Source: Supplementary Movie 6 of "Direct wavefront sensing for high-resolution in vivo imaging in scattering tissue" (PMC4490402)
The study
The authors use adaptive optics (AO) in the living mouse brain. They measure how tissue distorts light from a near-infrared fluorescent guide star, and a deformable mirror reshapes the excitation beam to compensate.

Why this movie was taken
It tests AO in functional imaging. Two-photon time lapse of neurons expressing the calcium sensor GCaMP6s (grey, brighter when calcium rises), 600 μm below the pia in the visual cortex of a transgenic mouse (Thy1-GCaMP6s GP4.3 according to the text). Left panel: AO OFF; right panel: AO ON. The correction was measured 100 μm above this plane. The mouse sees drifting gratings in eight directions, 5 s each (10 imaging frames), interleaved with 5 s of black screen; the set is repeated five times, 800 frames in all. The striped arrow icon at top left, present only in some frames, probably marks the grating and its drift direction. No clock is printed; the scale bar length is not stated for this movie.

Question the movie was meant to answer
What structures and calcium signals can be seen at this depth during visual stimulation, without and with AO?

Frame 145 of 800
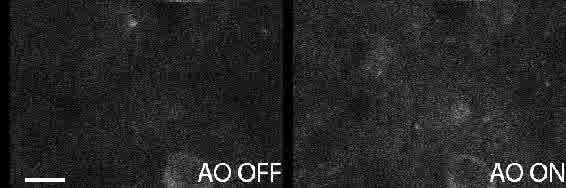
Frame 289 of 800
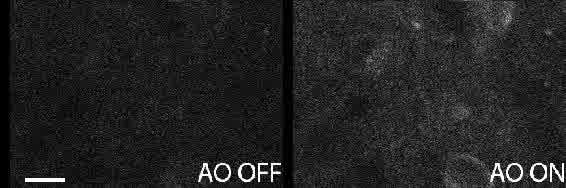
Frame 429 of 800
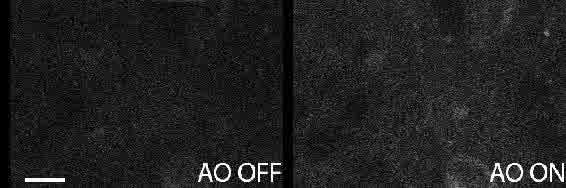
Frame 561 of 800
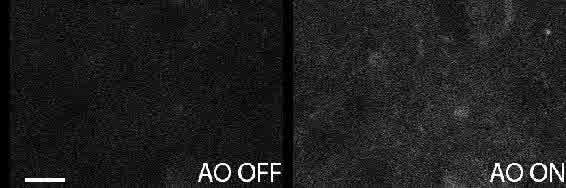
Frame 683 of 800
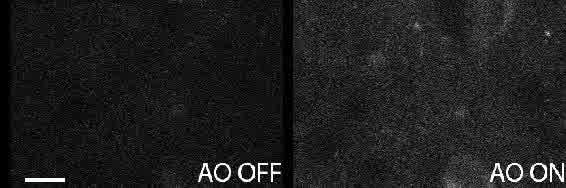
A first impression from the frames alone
A single small process is bright in four of five sampled upward gratings and in none of the sampled downward ones. In the contact sheets this process is bright during upward drift at frames 115, 274, 434 and 593, and not at 753. It is not conspicuous during downward drift at frames 92, 251, 411 and 571. The two directions share an orientation, so this could be direction-selective calcium in one bouton or dendritic segment. It also fires at other times (frames 137, 206, 479, 502, 525), so any drive would sit on top of spontaneous activity. The downward frames were sampled about 0.5 to 1 s after onset and the upward ones later, so sampling phase could create part of the difference. Upward always follows downward, so order is a second confound. The notes treat this process mainly as spontaneous.

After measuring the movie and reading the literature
Bright spot fires for downward motion too
A small nerve-fibre spot in deep mouse visual cortex that seemed to light up only for upward-moving stripes also lit up for downward ones in the same four of five repeats, and flickered just as often between stimuli.

Tests that could not be run or went the other way come first. Stimulus order is fixed, so order cannot be separated from direction. Only odd frames were decoded. Under the strictest test no spot in this movie is tuned (0 of 41), so sensitivity here rests on simulation. The contact-sheet pattern is itself improbable by chance (1.9%, or 1 of 380 shifts), and upward and downward together have higher window maxima than the other directions (p = 0.003, post hoc).

The candidate was one small process beside a ring-shaped neuron, said to brighten in four of five upward gratings and no sampled downward one. The upward half is correct: 4 of 5 repeats, with the fifth dim. The downward half fails once the whole window is used: the process is bright in 4 of 5 downward repeats too, the same four. Maxima are 111, 130, 116 and 102 grey levels above the local ring, against 129, 122, 94 and 87 for upward. It is obvious by eye at downward frames 99, 259, 417 and 573. Downward frames 251, 411 and 571 are the first of their windows and happen to be dim. The reader foresaw this risk, and the stated refutation is met.

Upward minus downward changes sign across repeats (p = 0.25). Bright frames are as common in black-screen windows (91%) as in grating windows (84%) in repeats 1-4. The AO OFF run shows no preference. Movies 4 and 5 show that the test finds tuning where it exists (31 of 41 and 30 of 42 spots). An added upward-only transient of 40 grey levels would be found 94% of the time, one of 20 only 44%, so a weak bias remains possible. A weak vertical-axis preference is the strongest rival (about 18%), but it too would mean responses to both directions.

The cause of the flicker is untested. It follows brightness across the panel, including a vessel shadow (r = 0.60), but not the granule (r = 0.03). Ongoing calcium activity is likely; shared scattered light may contribute. Slow focal drift is real, and drift or bleaching may explain the dim fifth repeat.

The paper plots tuned neurites at 400 and 500 um only (Figure 3), and its supplement holds no functional figure. Direction-selective boutons in V1 are known (PMC8918919). The claim of up-only firing should be dropped, for this process only; nothing new is left.

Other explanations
- Weak vertical-axis drive, up and down alike (about 18%): window maxima p = 0.003, post hoc among several axes and measures; window means 54 and 46 but rightward also 54; blank-subtracted tuning not repeatable (p = 0.43); absent in AO OFF. It would also refute up-only firing.
- True up-over-down selectivity (about 4%): downward maxima equal upward in the four active repeats; up-down p = 0.25. A bias below about 20-30 grey levels could hide.
- Focus jitter, brightness or added background making the flicker (about 3% as sole cause): the granule does not flicker with it (r = 0.03; late frames -0.10), but the vessel shadow does (r = 0.60), so a contribution is open. Slow drift is real: granule about 0 to 45, process moves about 2 px.
- Order (upward always follows downward): cannot be tested here; moot for the main claim because both respond.

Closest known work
PMC4490402 (opened): direction-tuned and untuned neurites at 400-500 um after AO; same preparation, not this process. PMC8918919 (passages opened): nearest to the proposed reading; direction-selective thalamic boutons in all V1 layers, with proper statistics. PMC5519560 (passages opened): stimulus-independent neuropil fluctuations coherent over at least 200 um; a possible cause of shared flicker, not shown here. PMC6329792 (abstract only): layer 5 V1 neurons broadly tuned. Nothing is left as new.

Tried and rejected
- Untrended permutation test called the drifting granule tuned; dropped. High-pass version: process p = 0.13, lower spot p = 0.001, 3 of 41 here, 33 of 41 and 35 of 42 in Movies 4 and 5. Blank-subtracted version: process p = 0.43, lower spot 0.058, 0 of 41 here, 31 of 41 and 30 of 42.
- Lower spot as positive control: withdrawn for that reason.
- Neuropil coupling as mechanism: withdrawn after the vessel test, although regression on the panel background leaves no direction effect (p = 0.57).
- Frames 92, 274, 434 were not decoded and were judged from neighbours.

